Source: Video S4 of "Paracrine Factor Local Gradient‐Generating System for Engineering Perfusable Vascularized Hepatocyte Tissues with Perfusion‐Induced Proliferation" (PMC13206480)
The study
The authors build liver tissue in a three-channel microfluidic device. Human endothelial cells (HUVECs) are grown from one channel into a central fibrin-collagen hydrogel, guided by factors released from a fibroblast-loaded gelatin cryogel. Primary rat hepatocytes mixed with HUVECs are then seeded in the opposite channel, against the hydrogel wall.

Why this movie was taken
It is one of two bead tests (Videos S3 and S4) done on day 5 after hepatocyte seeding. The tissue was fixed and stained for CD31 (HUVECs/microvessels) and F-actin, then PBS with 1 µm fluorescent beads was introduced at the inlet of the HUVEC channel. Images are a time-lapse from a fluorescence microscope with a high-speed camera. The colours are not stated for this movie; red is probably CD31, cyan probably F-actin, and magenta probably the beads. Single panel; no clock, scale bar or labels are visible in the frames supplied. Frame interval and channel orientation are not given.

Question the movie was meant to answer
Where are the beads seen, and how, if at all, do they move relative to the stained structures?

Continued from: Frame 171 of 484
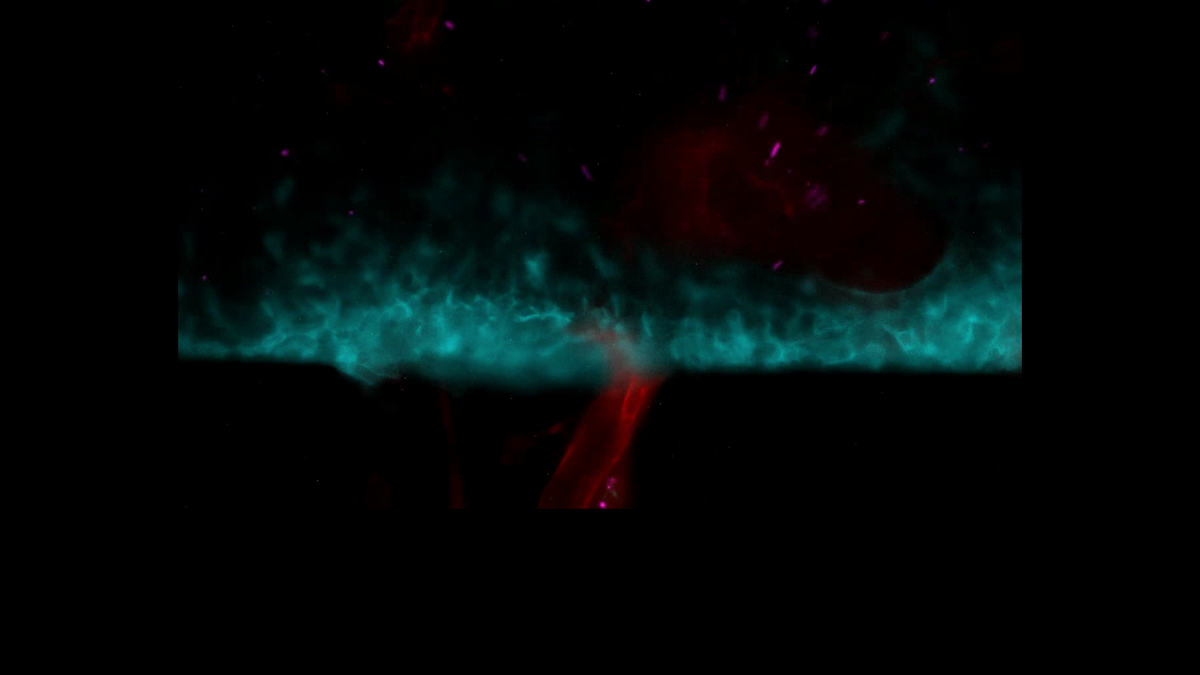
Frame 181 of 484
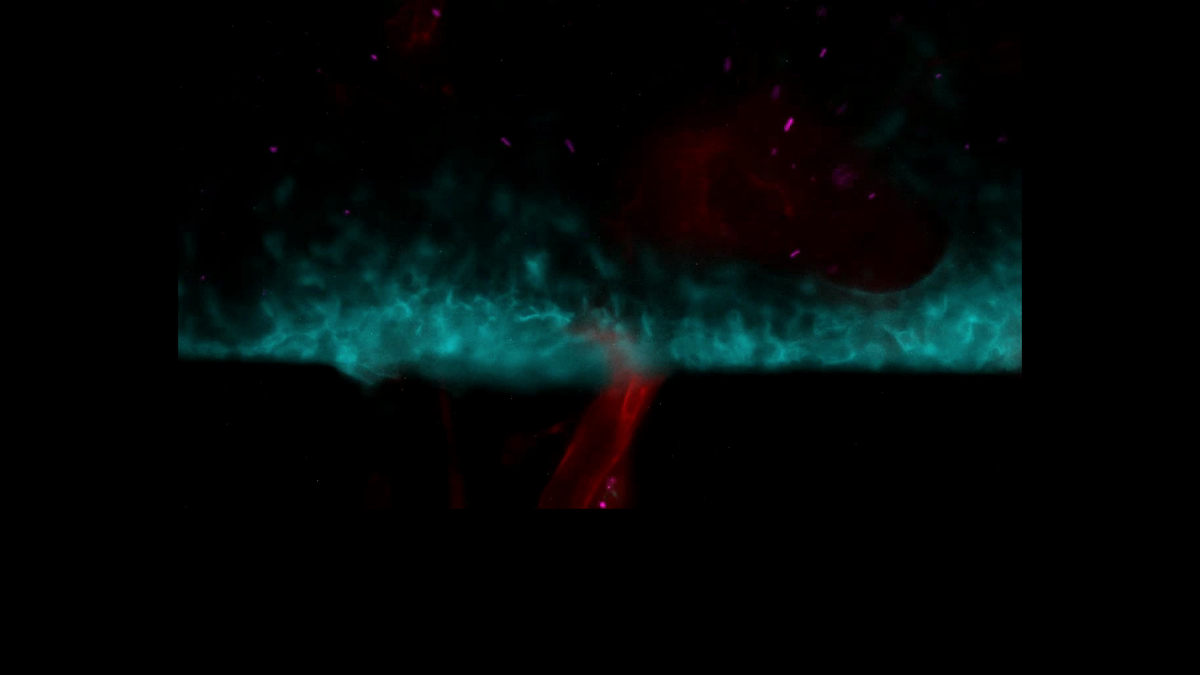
The fixed tissue's local outlet keeps feeding a steady fan, but few new beads arrive. The clearest newcomer is faint and skirts the F-actin-rich tissue beneath the CD31-positive region, ahead of a sharper bead that it outpaces. It is first detectable well away from the outlet, so it probably came into focus there rather than entering the channel at that spot.

The very blurred bead over the CD31-positive region can now be followed throughout. It travels slightly farther than the bright streak and nearly three times as far as a nearby sharp bead, which firms up my tentative reading of its speed. The fastest fluid therefore probably lies outside the focal plane. On the opposite side, a faint bead brightens as it moves outward.

Paths on both sides still trace back to the tissue around the vessel's entry, while the vessel's own beads stay stuck. The connection through the tissue remains inferred, not seen.

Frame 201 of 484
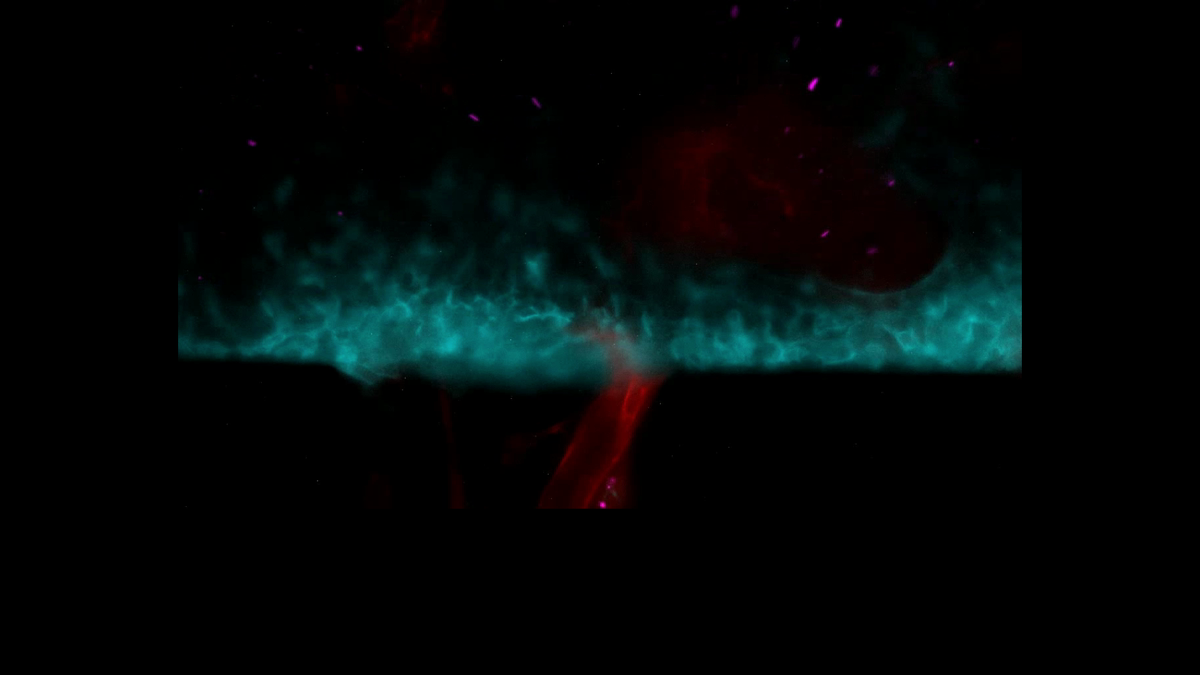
Fluid still spreads steadily from the local source, but the supply of beads has lapsed again. No new bead appears close to the outlet, while beads already in the hepatocyte channel keep moving away on both sides. As in the earlier gap, steady flow with few beads suggests that delivery depends on beads arriving or being released upstream, not on changing pressure.

The bead skirting the tissue beneath the CD31-positive region becomes sharper and pulls further ahead of its neighbour, while the very blurred bead beyond it fades out. Beads are probably drifting both toward and away from the focal plane, so some streamlines slope in depth, perhaps over uneven tissue.

Paths still converge within the F-actin-rich tissue, nearly in line with the vessel's course through the gel, although the visible CD31-positive extension bends away from that spot. The vessel's own beads remain stuck, so an out-of-focus vessel branch and a leak both remain possible.

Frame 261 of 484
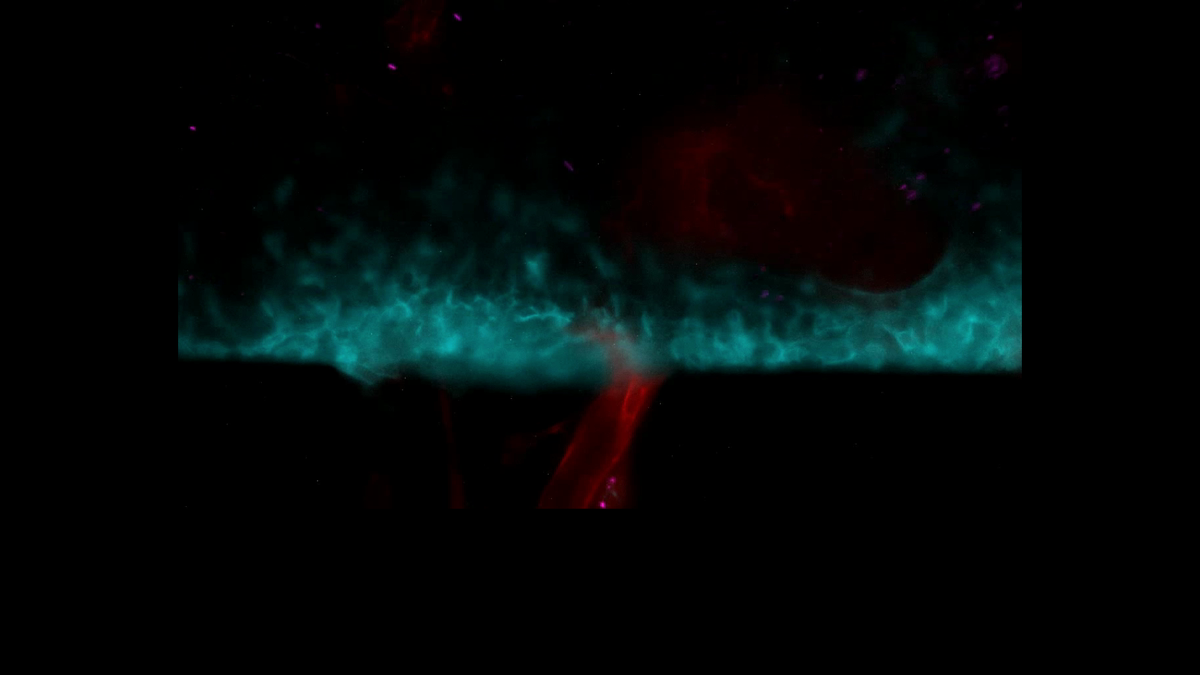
Fluid from the local outlet has begun delivering beads again, ending the second gap, and several now arrive close together. A blurred pair appears over the CD31-positive region and catches a sharper bead; one overtakes it, moving roughly one and a half times as fast. Three fainter beads follow late, skirting the F-actin-rich tissue beneath the region. Small groups would fit release of beads held upstream, though they could have entered the inlet unevenly.

One new bead travels away from the tissue toward the opposite side, slowing as it goes. Its path extrapolates back to the same spot in the tissue ahead of the vessel, so the outlet has probably kept its position while supply fluctuated. Another bead crosses the F-actin-rimmed edge of the CD31-positive region without turning, strengthening the view that this rim is not a barrier at that depth.

The vessel's own beads remain stuck and no bead is seen crossing the tissue, so an endothelial-lined route remains an inference.

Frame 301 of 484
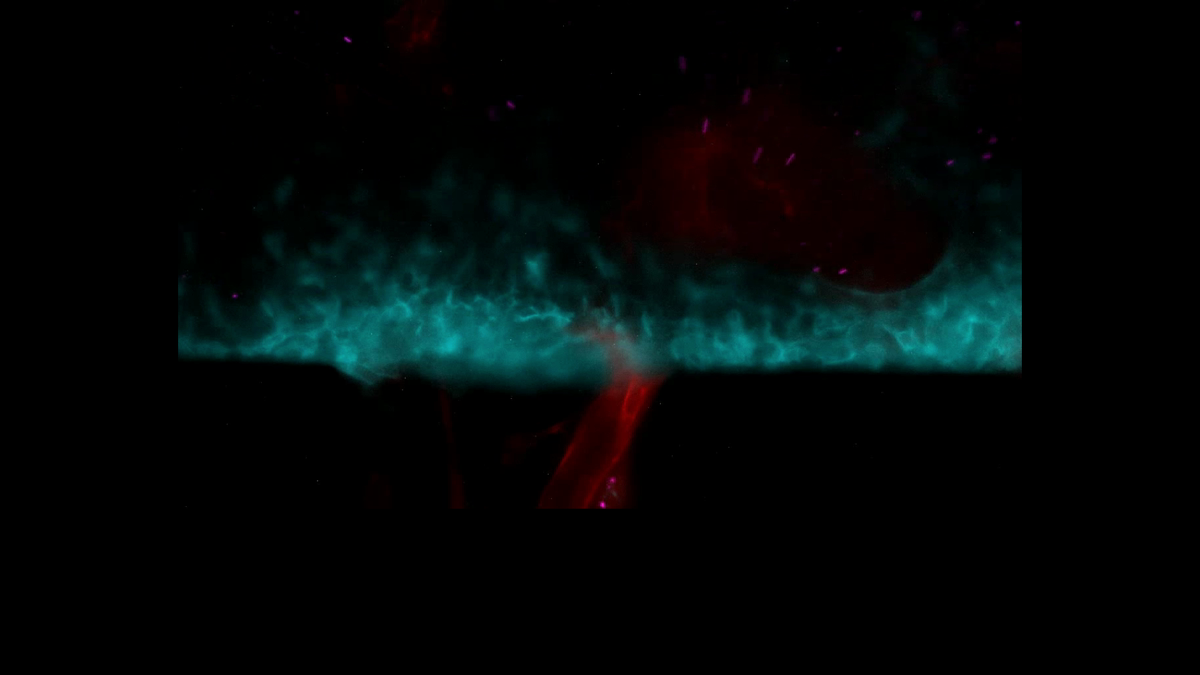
The local outlet now releases another dense group of beads: about five blurred beads emerge in quick succession near the source and fan out as streaks over the CD31-positive region. They slow as they spread, and tracing two of the clearest paths back brings them together in the outer F-actin-rich tissue, close to the vessel's entry. A burst from one small spot while older beads keep drifting steadily favours clustered bead supply over a pressure pulse, probably from clumps freed upstream or uneven entry at the inlet.

Beyond that region, the blurred pair noted earlier has passed the sharper bead, still moving about one and a half times as fast, so beads probably stay in their own fluid layers. Beads skirting the tissue sharpen and pass the F-actin rim without turning, so it still does not confine them.

The vessel's beads remain stuck. Local delivery is now well supported, but the route through the tissue remains unseen.

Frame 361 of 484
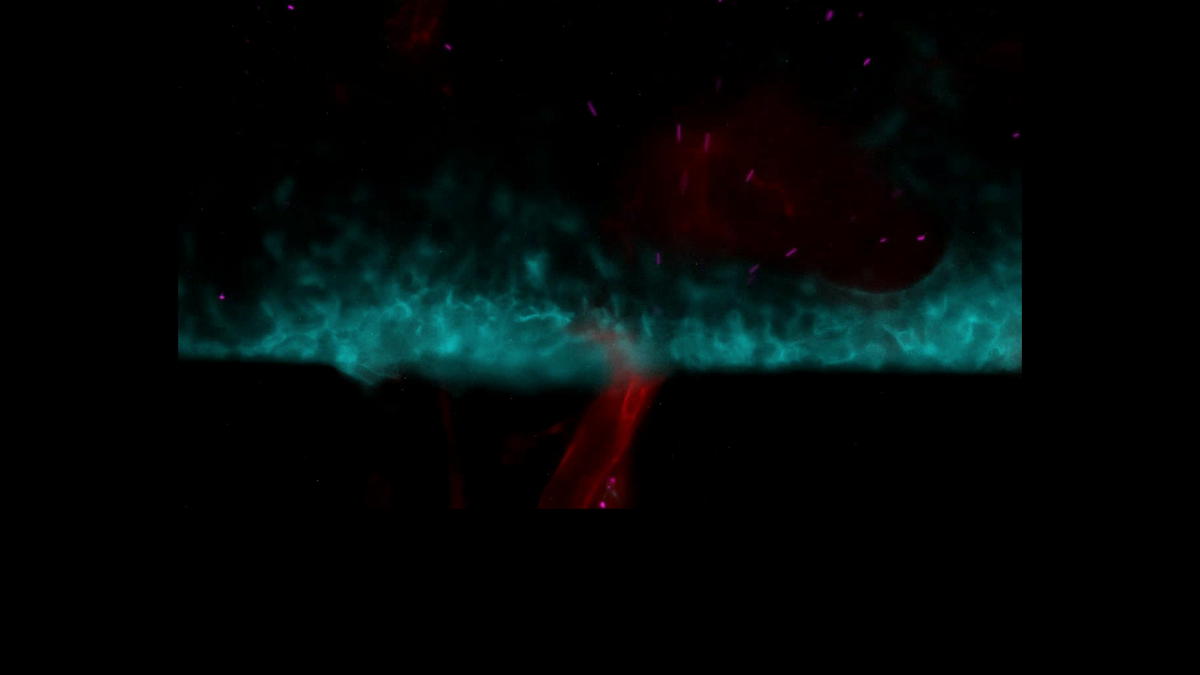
Fluid from the local outlet delivers a second cluster, at least seven beads, larger than the last. For a time no streak appears near the source while the earlier cluster moves outward. Blurred streaks then arrive close together, covering a wide arc from just past perpendicular, on the opposite side, to a shallow angle along the F-actin-rich tissue. They slow as they spread, and the fastest move much as those of the previous cluster did. Pressure has therefore probably stayed constant while bead supply fluctuates, strengthening the case for grouped release upstream or uneven entry at the inlet.

The widely diverging paths trace back to the same small patch of outer tissue ahead of the vessel's entry, so the fixed tissue's outlet has kept its position. Two faint late arrivals can first be made out within the outer F-actin-positive cells themselves, almost at that patch, which is the closest any bead has been seen to the outlet. Above the tissue-skirting pair, a blurred bead moves about twice as fast and passes the trailing member, again fitting layered flow.

The vessel's own beads remain stuck and none is seen deeper in the tissue, so neither an out-of-focus endothelial branch nor a leak is excluded.

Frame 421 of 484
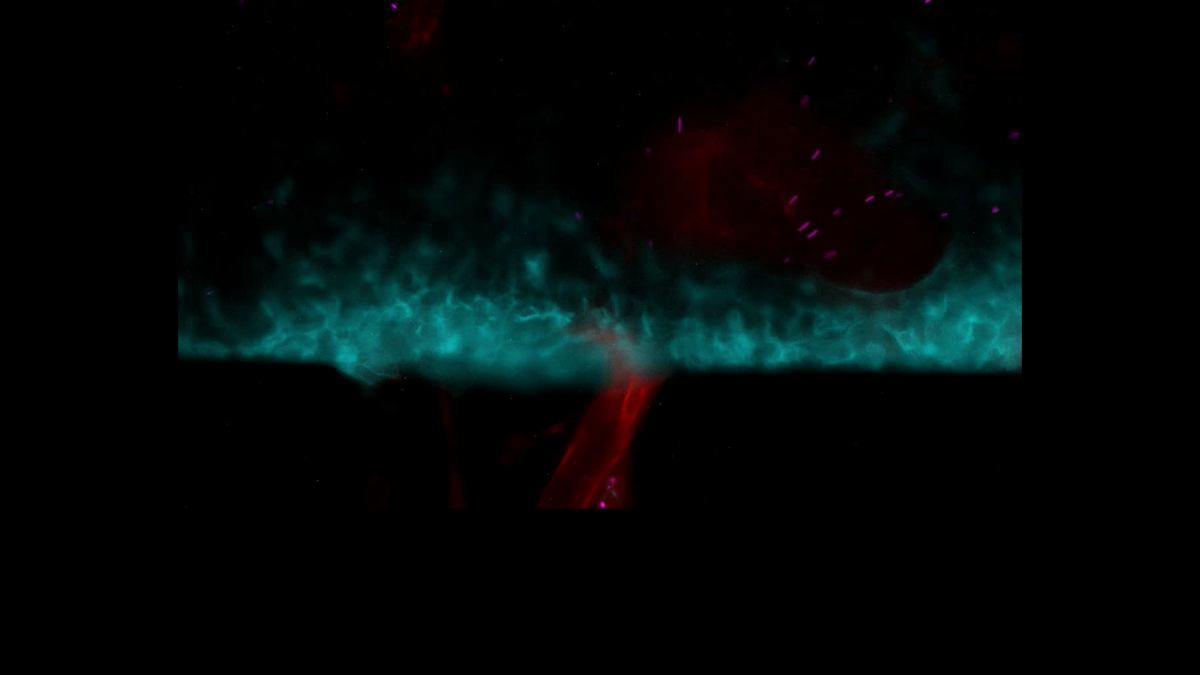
Fluid from the local outlet keeps carrying beads outward, and the layered flow now breaks up groups that arrived together. Two beads that start almost side by side over the lower CD31-positive region separate steadily, the initially rear one travelling about 1.4 times as far. A later close pair instead stays together, probably because both entered the same fluid layer. Bead spacing well beyond the tissue therefore says less about grouped release upstream than bursts near the outlet do.

Two faint beads that come into view together in the outer F-actin-rich tissue also part company: one heads toward the opposite side, while the other creeps more nearly straight out at about half the pace. Such divergence from almost one spot supports a single small outlet there.

Supply continues as more staggered arrivals, most crossing the CD31-positive region obliquely. One bright streak heads straight out, much as an earlier one did, so the fan and its origin have probably not changed. Late on, few distinct beads remain near the outlet.

The beads within the vessel are still stuck and none crosses the dense tissue, so more delivery has not clarified whether endothelium lines the route.

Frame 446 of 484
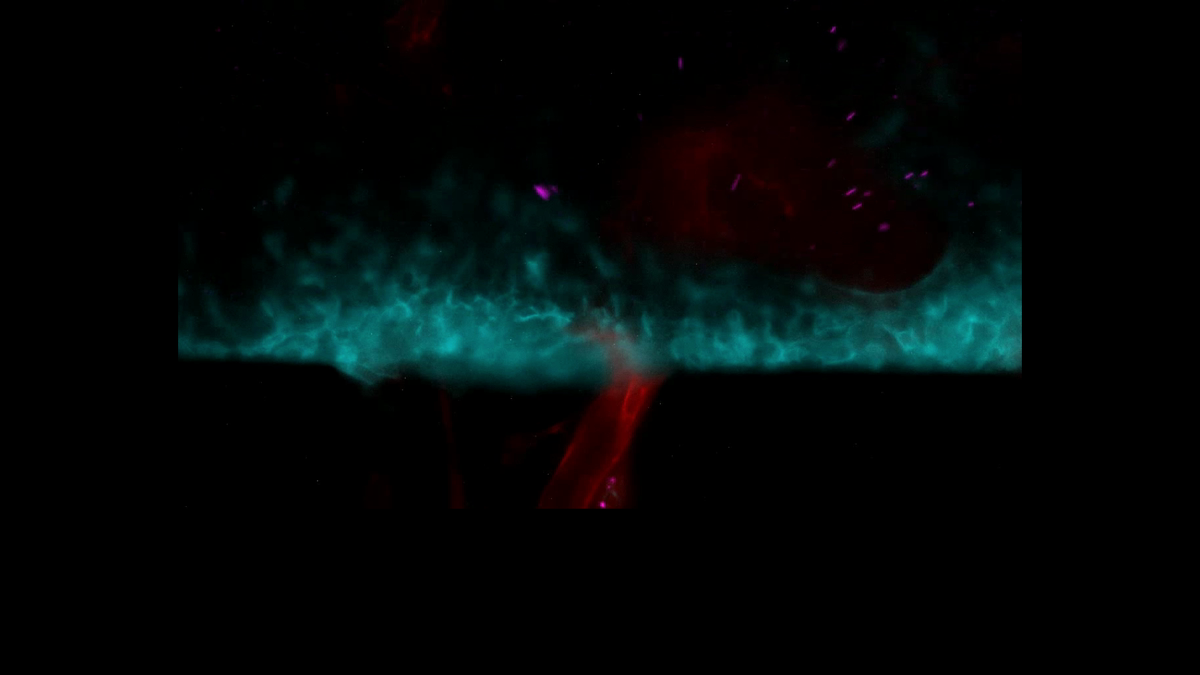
Fluid from the local outlet now brings an unusually bright object, perhaps a small bead clump, into the hepatocyte channel. It appears as a faint smear over the looser F-actin-positive cells, on the side away from the CD31-positive region. It brightens and sharpens as it moves outward, probably rising or sinking into focus, and by the end is much larger and brighter than any bead nearby. It is not unique, though: the bright streak that earlier crossed the CD31-positive region became about as large and bright. Part of its size also comes from a faint bead on its flank, which it overtakes at two to three times the speed and now overlaps, again fitting layered flow.

A new streak over the CD31-positive region moves about as fast at a similar distance from the outlet, so flow remains balanced on both sides. The bright object's path points back to the same tissue near the vessel's entry. If it and the earlier streak are aggregates, clumping upstream would help explain the uneven supply, but brightness and focus alone cannot count beads. The vessel's own beads stay stuck.

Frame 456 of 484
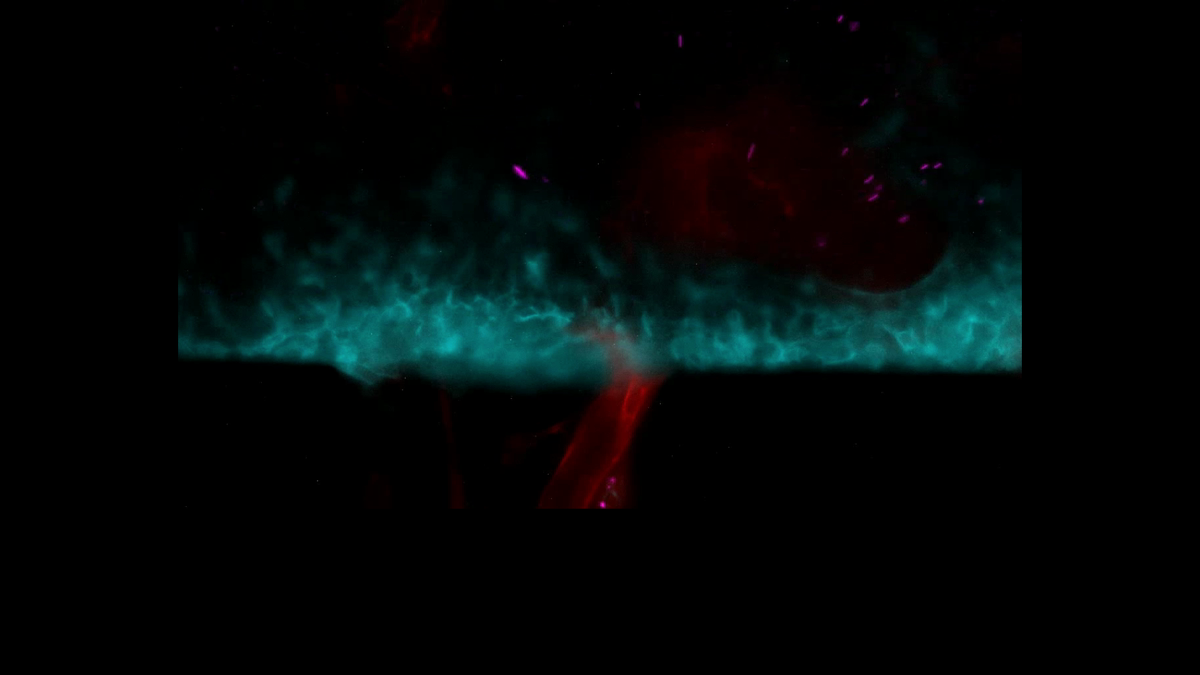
Fluid from the local outlet keeps pulling apart beads that lie at different depths. The faint bead on the bright object's flank, overlapping it before, now trails clearly, having moved less than half as far. Free of this overlap, the leading object is a compact streak of steady brightness. It still outshines its neighbours, so it may be a small cluster or one bead in better focus; these frames cannot tell which.

On the other side, a blurred bead over the CD31-positive region brightens but moves less than half as far as a bead farther from the outlet. Blurred beads are therefore not always in fast fluid; this one is probably near a surface outside the focal plane.

No distinct bead emerges beside the tissue, yet the outward drift continues on both sides, again separating flow from bead supply. The vessel's own beads stay stuck, and the route through the tissue remains unseen.

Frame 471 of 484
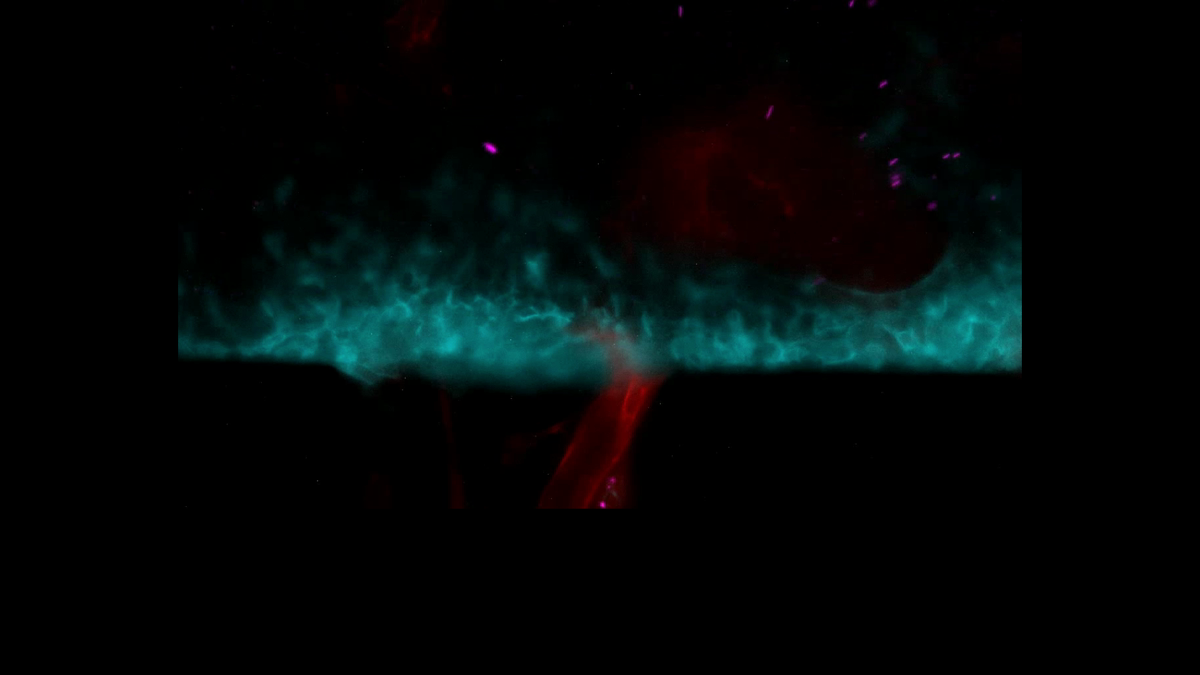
Fluid from the local outlet is still spreading at a steady rate, and the fastest beads show that it spreads almost equally in every direction. The bright bead on the side away from the CD31-positive region, a streak crossing that region, a bead heading straight out and one further along the tissue all fit one trend: speed falls roughly in inverse proportion to distance from the source. The hepatocyte channel therefore probably offers similar resistance on all sides, and the CD31-positive region adds little at this depth.

The bright bead or small cluster becomes shorter as it slows, so part of its earlier length was probably motion streaking. The slower bead on its flank fades, as does the blurred one creeping over the CD31-positive region, probably by leaving focus. Near that region's far edge, a rear bead closes on a slower neighbour, again fitting layered flow.

A faint bead appears late beside the F-actin rim, but none is seen emerging at the outlet. The vessel's beads remain stuck, leaving the route through the tissue unseen.

